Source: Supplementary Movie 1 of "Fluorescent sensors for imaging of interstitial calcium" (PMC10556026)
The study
The authors engineer GreenT-ECs, genetically encoded green fluorescent sensors with very low calcium affinity, meant to report calcium in the fluid between cells. They test them as purified proteins, on cultured cells, in rodent hippocampal neurons and slices, and in transgenic zebrafish.

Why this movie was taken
It is part of validating the sensor in brain tissue. It shows an organotypic hippocampal slice from wild-type mouse pups. Neurons carry GreenT-EC (delivered by AAV, CaMKII promoter), anchored to the outside of the cell membrane by a GPI anchor; the sensor is brighter when it binds calcium. The slice sits in medium with 1.5 mM calcium, and solution with 8 mM calcium is puffed locally from a glass micropipette. The matching figure describes repeated brief puffs (500 ms each). Single panel, shown in false colour that the paper does not explain (black and blue appear to be low, green to yellow higher). No reference fluorophore was used. The microscope used, frame interval, puff times, pipette position and scale are not given for this file.

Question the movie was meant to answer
Does sensor fluorescence at the neuronal surface change during local calcium puffs, and if so, where and with what time course?

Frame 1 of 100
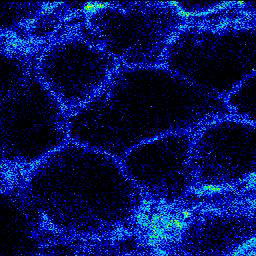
Pyramidal neurons, the main cells in which the CaMKII promoter is active, lie packed together here, probably in the hippocampal cell body layer. Their somata appear as dark rounded profiles with thin luminous rims, as expected if GreenT-EC hangs on its GPI anchor outside the membrane and the cytoplasm stays largely empty of it. Between neighbours runs the interstitial space, in brain typically clefts only tens of nanometres wide, so each shared outline probably merges two membranes and the fluid between them. That fluid supplies the calcium that enters through channels during firing and transmitter release, and it exchanges with the bath by diffusion through winding paths.

The sensor's low affinity should leave it only partly occupied at 1.5 mM, with room to brighten when the 8 mM puff arrives. The experiment therefore asks how quickly added calcium reaches these clefts and leaves again.

The tissue now looks to be at rest: rims are dim and fairly even, with stronger signal in patches between somata. Those patches probably hold folded or tangentially cut membrane and neurites, hence more sensor; without a reference fluorophore, locally higher calcium cannot be excluded. One frame cannot prove that no puff has begun.

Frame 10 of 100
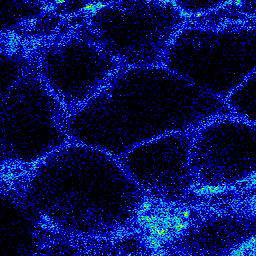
The interstitial calcium around these neurons is holding steady: GreenT-EC on the somatic rims and in the patches between cells brightens and dims only within pixel noise, with no rise that spreads from one side or outlasts a frame. No puff response is visible yet, so this stretch serves as a baseline, with the clefts probably near balance with the 1.5 mM bath. Any calcium the neurons draw in through spontaneous firing is either too small or too brief to show here.

The brightest patches keep their places and shapes, which strengthens the view that they mark dense membrane and more sensor. A local calcium excess would need constant supply to persist, because calcium typically diffuses across several micrometres of brain interstitium in well under a second. The sensor also shows no obvious fading, so bleaching is not yet distorting the baseline.

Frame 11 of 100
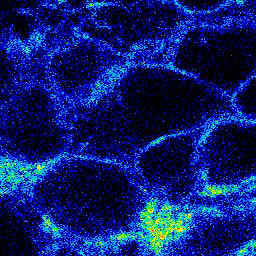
The neurons' surface GreenT-EC has brightened within one frame, the response expected when puffed 8 mM calcium enters the clefts and occupies more sensor. Many somatic rims gain signal and the dense patch between the lower somata gains most in absolute terms, while cell interiors gain only faint haze, as expected for a sensor facing the outside. The uppermost tissue, including most of the upper-left patch, has not brightened yet. A straight, field-wide border separates it from the responding tissue, which suggests that the image is scanned line by line and that calcium arrived just after those lines were read, rather than that the patch lies out of reach.

The tissue is pushed at the same moment. The uppermost neurites are already displaced but slightly dimmer than before, so movement seems to come a fraction of a frame ahead of calcium and does not by itself raise the signal. Most neurons slide toward the right-hand neuron, upper tissue spreading upward and lower tissue downward, probably under fluid pressure from the side of the left-edge patch. Tilting or refocused membrane may still add to local gains, especially in broadened contacts. Brightening at contacts that stay thin makes a real calcium rise more likely.

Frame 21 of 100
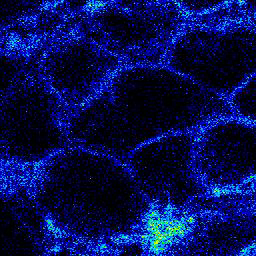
The added calcium reaches its fullest extent at frame 12 and then clears from the clefts, so GreenT-EC unbinds it and dims along the neurons' surfaces. The upper-left patch brightens only at frame 12, which shows that calcium reaches it too and fits its lines having been scanned just before arrival at frame 11. About 70 percent of the field's gain is gone two frames after the peak, a slower decline follows to about frame 16, and then the signal stays nearly flat. Thin somatic rims fade along with the dense patches, which fits a real fall in interstitial calcium. Diffusion and dilution into the surrounding 1.5 mM medium probably do most of this; uptake by cells may add a little. The unknown frame interval prevents giving a rate.

The neurons do not return fully: most settle slightly displaced toward the right-hand neuron, and the upper-left soma's outline is already blurrier than before the puff.

At frame 21 the lower tissue jumps again while the tissue above it stays still. The rims there first dim and then begin to brighten among the lowest membranes, so a second puff has probably just begun. Because the jump comes with dimming, movement alone does not explain the brightening.

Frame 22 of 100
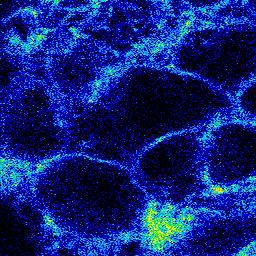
A second wave of calcium has entered the clefts, and GreenT-EC brightens along most neuronal surfaces. The puff began late in frame 21, when only the lowest tissue remained to be scanned, so its onset is nearly eleven frames after the first. That the sensor rises again after dimming shows that its calcium binding is reversible and that the first exposure did not leave it saturated. Somata remain mostly dark inside, so the gain stays mainly at the outer membrane.

The upper-left patch now gains in the same frame as its neighbours and reaches about the level it had one frame after the first response began. This fits an earlier puff relative to the scan, not better access of calcium to the patch, although a dark profile has appeared beside it and newly focused membrane could contribute.

The tissue is pushed again: the large central soma extends into a sharper corner, the small neuron beneath it regains its left outline, and the band above broadens. Those places mix calcium with movement. The stronger case for calcium comes from rims that brighten while staying thin, such as the upper edge of the large lower-left neuron.

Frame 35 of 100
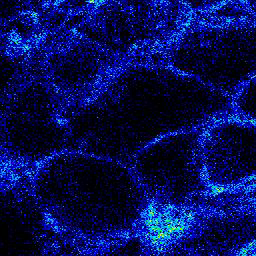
The interstitial calcium has been cleared, raised a third time and is now clearing again. After the second peak, GreenT-EC loses most of its gain within two to three frames along the rims and dense patches and reaches its low point by about frames 29 to 30. The lowest tissue jumps at the very end of frame 30, and by frame 31 the neuronal surfaces have brightened together, probably from another puff, to nearly the level of the second response. By frame 35 most of that gain is gone. The gap between onsets is about nine frames, against nearly eleven before, so spacing is only roughly regular.

Similar peaks separated by a return to low signal suggest that the clefts empty nearly completely between puffs and that the sensor does not stay loaded. Between-puff signal is slightly lower than at the start; displacement, focus or some bleaching could cause that.

The tissue also moves with each rise: the band above the large central neuron and the contact to its left broaden, then partly recover. Recoil is incomplete, however. Neurons settle a little farther toward the right-hand neuron, and the upper-left soma's outline stays blurred. Because movement repeats with the calcium, repetition alone cannot separate them; thin rims that brighten and dim remain the better evidence.

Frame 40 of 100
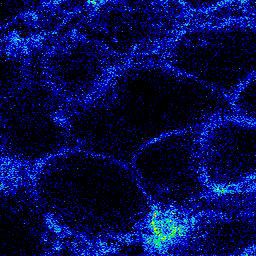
The interstitial calcium stays low until the end of this stretch, when a fourth puff begins. Through frame 39 GreenT-EC on the rims and dense patches changes little beyond frame-to-frame flicker, apart from slight further dimming. This fits a fast initial washout followed by a small, slow remainder as the clefts approach the calcium level of the surrounding medium.

At frame 40 the lower tissue jumps sideways and downward while the tissue above it holds still. The border is straight across the field, as expected if the push arrived when only the lower lines remained to be scanned. Signal among the displaced membranes first drops by about a fifth and then rises above its earlier level in the lowest tissue, so the brighter spots along the dense patch between the lower somata probably mark calcium beginning to arrive. The small central neuron's left outline also becomes a continuous thin line, and its lower part reshapes. Pressure therefore seems to reach the neurons a fraction of a frame before calcium does, and a sharper local outline alone is not evidence of more calcium.

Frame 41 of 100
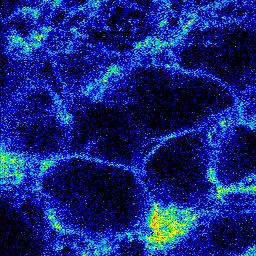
A fourth pulse of calcium, begun at the end of frame 40, has filled the clefts, and GreenT-EC has brightened along nearly all the neuronal surfaces. The upper edge of the lower-left neuron and the lower rim of the neuron at the right gain signal while remaining thin, the better evidence for real calcium binding. The field's gain is clearly larger than in the earlier responses, showing that three exposures have not used up the sensor's range; a stronger or longer puff could explain the difference, but puff settings are not given. Arrival across the field within about a frame hides any spreading front from the pipette.

Pressure probably displaces the tissue again: the large central soma's right corner extends, and the small neuron beneath it shifts right, its left contact blurring and widening. Faint haze also rises over the leftmost soma, probably from membrane above or below focus rather than sensor inside the cell.

The four puffs begin roughly nine to eleven frames apart.

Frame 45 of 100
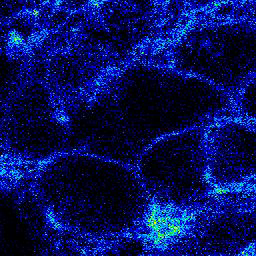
The fourth calcium pulse is clearing from the clefts, and GreenT-EC loses about two thirds of its gain by frame 44 and about four fifths by frame 45. Rims that stay thin, such as the upper edge of the lower-left neuron, dim with the dense patches, so falling calcium is the better explanation than defocus alone. Clearance takes somewhat longer than after the first three pulses, as expected if more calcium was delivered.

The neurons appear not to pass their peak together. At frame 42 the patches at the left edge and between the lower somata are already dimming, while the upper-left patch and the band above the large central neuron hold or gain signal. Much of this probably comes from the line scan: the upper tissue is read earlier in each frame, and so sooner after the puff, than the lower tissue. Once that offset is allowed for, the upper patch, the band and the dense lower patch fall to half on similar schedules, so no longer calcium path to the upper tissue is needed.

As the signal falls, the small central neuron shifts back leftward and its large neighbour's right corner retracts, a partial recoil. The haze over the leftmost soma fades too, as expected if it came from out-of-focus surface sensor.

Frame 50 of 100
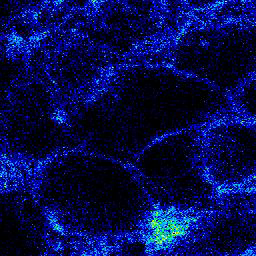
The interstitial calcium reaches its between-puff level, and a fifth puff begins at the end of the interval. Through frame 49 GreenT-EC loses only a little more signal as the last of the fourth pulse leaves the clefts, and most thin rims vary little beyond flicker.

At frame 50 the lower tissue jumps while the neurons above it stay in place. The right-hand neuron's lower-left corner loses its bright, rounded edge, and the dense patch between the lower somata shifts downward and brightens. As at frame 40, the border of the jump is straight across the field, and the displaced membranes first dim and then brighten in the lowest tissue. This fits a puff that started when most of the frame had been scanned. Fluid pressure probably moves the tissue first, and calcium follows within a small fraction of a frame; late relaxation or drift would not be expected to produce both steps in that order.

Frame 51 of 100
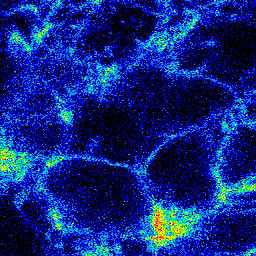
A fifth pulse of calcium, begun late in frame 50, has filled the clefts, and GreenT-EC brightens along most neuronal surfaces, ten frames after the fourth. The lower-left neuron's upper edge gains clearly while staying thin, so more calcium on the same kind of membrane explains it best. The dense patches at the left edge and between the lower somata also gain strongly, so the sensor still has range after four exposures.

The small central neuron's upper-left rim moved rightward with its soma and probably tilted, so its change is a poor measure of calcium. The right-hand neuron's left rim narrows from a diffuse band to a sharp line, so refocusing adds to its gain. Haze returns strongly over the leftmost soma and faintly over its neighbours, again probably out-of-focus surface sensor.

The lower tissue was pushed, and began to brighten, at the end of the frame before, so movement and calcium belong to the same puff; the apparent one-frame lead of movement mostly reflects when the scan caught each region.

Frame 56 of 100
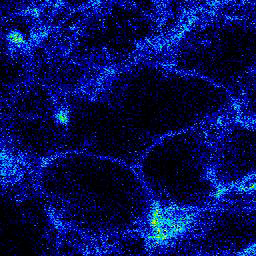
The fifth calcium pulse peaks at frames 51 to 52 and is washing out of the clefts: GreenT-EC loses over half of its gain by frame 54 and then dims more slowly to frame 56. The lower-left neuron's upper edge fades while staying thin, so unbinding as calcium falls explains this best.

At frame 52 the left-edge patch is already dimming, while the upper-left patch and the band above the large central neuron still gain. The upper tissue is read earlier in each frame and hence sooner after the puff; allowing for that, the upper patch, the band and the dense lower patch decline on similar schedules. Later calcium arrival above is therefore not shown. The upper-left patch also condenses into a compact spot, so refocused membrane may contribute.

As haze clears from the leftmost soma, a thin upper rim shows briefly and its interior darkens, supporting out-of-focus surface sensor over calcium inside the cell. The small central neuron recoils partly leftward, and its right-hand neighbour's sharp left rim breaks up again, so part of that rim's loss is probably tilt or focus. The compact spot beside the leftmost soma keeps about half of its gain at frame 56, when the left-edge patch keeps only about a tenth. Scan order cannot explain so large a difference; slow local exchange or dense membrane moved into focus could.

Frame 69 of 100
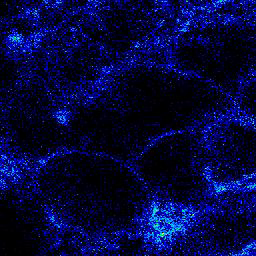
The interstitial calcium is left undisturbed here, and the surface signal settles to its lowest level so far. No sixth pulse appears near frame 61, where the ten-frame rhythm would place one: neither a brightening nor a push on the tissue occurs between frames 57 and 69. GreenT-EC instead dims gradually to about frame 65, then stays nearly flat. The lower-left neuron's upper edge and the patch between the lower somata fade together, which fits a slow remainder of calcium leaving the clefts. The field ends about a third below its starting level in display units, however, so bleaching, lasting displacement or a shift in focus probably contributes as well.

The compact spot beside the leftmost soma dims too, but more slowly than the left-edge patch, and returns to near its earlier level by frame 69. That leaves slow local exchange and changing focus as possible explanations.

The right-hand neuron's left rim looks somewhat more continuous around frames 60 to 63 and then patchier, while no neuron shifts detectably. A small focus change or flicker on dim membrane is the likely cause, so this is not an instance of the puff's push without calcium.

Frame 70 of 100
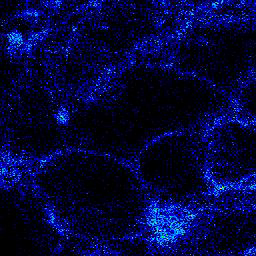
A sixth puff is probably just beginning, although nearly all of the tissue still shows low interstitial calcium. GreenT-EC on thin rims such as the lower-left neuron's upper edge stays near its low level, and the dense patch between the lower somata keeps roughly its brightness. Most of the neurons are also still in place, so small differences in their dim outlines, such as the contact between the lower-left and small central neurons, fit flicker better than a shift.

Only the lowest strip of tissue, along the lower border of that dense patch, has jumped downward and dimmed slightly. The change starts along a straight line across the field, as it did in the frames just before earlier responses. This suggests that the push arrived as the last lines of this frame were scanned, ahead of any calcium. A prompt rise in the next frame would support that reading; continued low signal would favour a local drift.

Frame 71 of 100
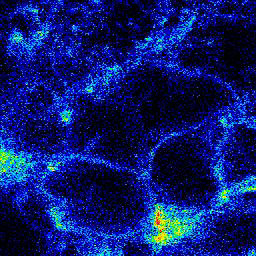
A sixth pulse of calcium has entered the clefts, and GreenT-EC brightens along most neuronal surfaces, twenty frames after the fifth. The lower-left neuron's upper edge gains while staying fairly thin, and the left-edge patch and the patch between the lower somata gain most, as expected where membrane carries more sensor. The sensor therefore still binds and reports calcium after repeated exposure.

The uppermost tissue has brightened least so far. It is scanned first in each frame, so it was probably read very soon after the calcium arrived and has not yet had time for its full rise.

The tissue is pushed along with it: the small central neuron and the right-hand neuron's left rim shift rightward, and the large central neuron's right corner extends. The upper-left patch now borders a dark rounded profile, so focus also contributes there. The prompt rise shows that the jump of the lowest tissue at the end of frame 70 was the start of this puff: pressure moved the membranes, and calcium followed within a fraction of a frame.

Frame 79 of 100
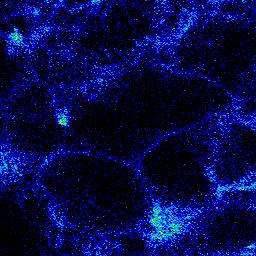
The sixth calcium pulse crests in the clefts at frame 72 and then washes out: GreenT-EC loses over half of its gain by frame 75 and fades slowly to frame 79. The lower-left neuron's upper edge dims while staying thin, so calcium unbinding explains this better than focus alone. This is the largest pulse relative to its preceding level so far, and it takes about four frames from the puff to fall to half, against two to three for earlier ones. More calcium delivered, or slower exchange in displaced tissue, could cause this.

Between frames 71 and 72 the left-edge patch and the patch between the lower somata change little, while the upper-left patch and the band above the large central neuron brighten strongly. The puff began just before frame 71, so the upper tissue, scanned first, was caught early in its rise and the lower tissue near its peak. Scan order accounts for most of this difference, and calcium need not arrive later above.

The compact spot beside the leftmost soma stays near its maximum through frame 74 and still keeps over half of that gain in its core at frame 77, when the dense patches keep about a quarter. Its slower fall could mean a pocket that exchanges poorly with the surrounding fluid, or membrane held in better focus. The small central neuron recoils partly leftward as calcium clears.

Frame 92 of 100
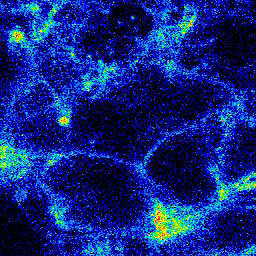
Two further calcium pulses enter the clefts in this stretch. After the long washout, GreenT-EC stays low through frame 84, with no rise near 81. The lower tissue then jumps during frame 85, the lowest membranes begin to brighten, and by frame 86 the signal has risen along rims and dense patches across the field. This seventh pulse, about fifteen frames after the sixth, is smaller and brief, and most of its gain is gone by frame 88.

An eighth puff follows less than six frames later. At frame 91 the lower half of the tissue is already bright while the upper half is not, with a straight border between them, as expected if calcium arrived midway through the scan. By frame 92 the whole field is bright. The upper edges of the lower-left and small central neurons brighten while staying thin, which supports real calcium binding and shows that the sensor still responds strongly, even soon after another exposure.

The small central neuron's left rim fades at frame 85 because the tissue is being pushed, and it reappears with the calcium rise. The compact spot brightens with both pulses. The leftmost soma now shows an upper rim amid haze, probably surface sensor coming into focus as fluid pressure shifts the tissue. Irregular intervals of about fifteen and six frames show that no fixed rhythm holds here.

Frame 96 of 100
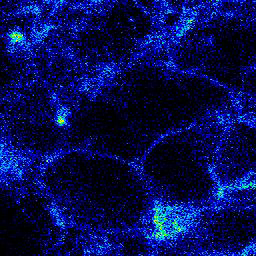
The eighth calcium pulse is washing out of the clefts, and GreenT-EC loses about half of its gain by frame 94 and about four fifths by frame 96. The upper edge of the lower-left neuron dims, so unbinding of calcium again explains this best. With frame 92 near the peak, this clearance is slower in frames than after the first three pulses but not slower than after the sixth. Repeated puffs therefore have not blocked the route out, and a larger calcium load may explain the longer washout.

The left-edge patch already dims by frame 93, while the upper-left patch stays bright. The upper tissue is read earlier in each frame, which accounts for part of this difference but not clearly all of it. The compact spot beside the leftmost soma holds its brightness through frame 94 and still keeps over a third of its gain at 96. It lagged in the same way after the sixth pulse, so slower exchange there remains a serious possibility, though focus or dense membrane could give the same result.

The leftmost soma's upper rim vanishes with its haze, and the large central neuron's upper-right rim sharpens as total signal falls, which points to tissue shift or tilt.

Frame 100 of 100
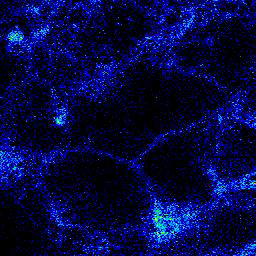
The interstitial calcium is in the slow tail of its eighth washout. GreenT-EC fades a little more on the upper-left patch, the compact spot and the patch between the lower somata, while somatic rims change mostly within flicker. The compact spot keeps a bright core through frame 97 and then declines toward its level before the two latest pulses, which fits slow exchange but also fluctuating focus.

No new puff is visible at frame 100. The small central neuron's left outline looks finer and the large central neuron's upper-right rim weaker, but the tissue moves by no more than about a pixel, and no straight-edged jump appears like those that opened earlier pulses.

Across eight detected pulses, surface signal rose quickly and mostly reversed, supporting reversible calcium reporting. The neurons have not returned to their first positions: many lie displaced by about a tenth of the lower-left neuron's width, mainly toward the right-hand neuron, and several upper outlines are lost. Movement and focus therefore still confound local amplitudes.

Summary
Pyramidal neurons carry GreenT-EC on their outer surface, where it samples the calcium in the narrow clefts between somata. The sensor's low affinity should leave it partly unoccupied at 1.5 mM, so added calcium can bind and brighten it. Signal is steady through frame 10. Surface signal then rises in eight pulses, first widespread at frames 11, 22, 31, 41, 51, 71, 86 and 92, each probably a puff. Several puffs begin late in the preceding frame, so onsets are about nine to eleven frames apart for the first five, then twenty, fifteen and six. Rises take about one to two frames. The gain falls to half about two frames after the puff in the first three pulses and about three to four after the larger later ones, followed by a slower tail, probably as calcium diffuses and dilutes into the medium. Soma interiors stay mostly dark apart from haze.

The tissue is pushed with every pulse and recoils only partly. By frame 100 many neurons lie displaced by about a tenth of the lower-left neuron's width, several upper and left outlines have been lost, and the between-pulse signal is lower than at frame 1. Lasting displacement or a focus shift is likely, and some bleaching cannot be excluded.

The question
The movie answers partly. Sensor fluorescence at the neuronal surface clearly changes: it rises repeatedly and mostly reverses, as in frames 10–16, 40–45, 50–56 and 70–79. The best evidence is the lower-left neuron's upper edge, which brightens and dims while staying fairly thin. In absolute terms the dense patches between somata and at the left edge are among the strongest responders, probably because they hold more sensor. The fractional gain is about half as large around the right-hand neurons as elsewhere in all eight pulses, which may mean that they lie farther from the pipette, but movement and haze also affect it.

The time course is known only in frames. Straight, field-wide borders at pulse onset, at a different place each time, indicate line-by-line scanning, so apparent delays between upper and lower tissue cannot be read directly as calcium travel. Without puff times, pipette position, a reference fluorophore or a control puff of 1.5 mM calcium, the movie cannot give rates, concentrations or a reliable map.

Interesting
At pulse onset the tissue moves first, dims slightly, and brightens about 0.1 to 0.2 of a frame later. Fluid pressure probably arrives before calcium, and movement alone does not produce the rise. Confidence is moderate to high for the order, lower for the cause. Recorded puff timing, calcium-matched puffs and a calcium-insensitive membrane marker would test this.

The neurons spread away from the side of the left-edge patch, and the fractional gain is smallest around the right-hand neurons. A pipette on the left would explain both. Confidence is low to moderate. Repeating the puffs with a visible pipette and a co-puffed inert dye would show it.

A compact spot beside the leftmost soma, not distinct at frame 1 but present by frame 35, stays bright after the left-edge patch dims in pulses five, six and eight, by more than scan order explains. It could be a poorly exchanging pocket, or dense membrane drifting into focus. Confidence is low. Ratiometric volumetric imaging and a co-puffed inert dye would separate these.

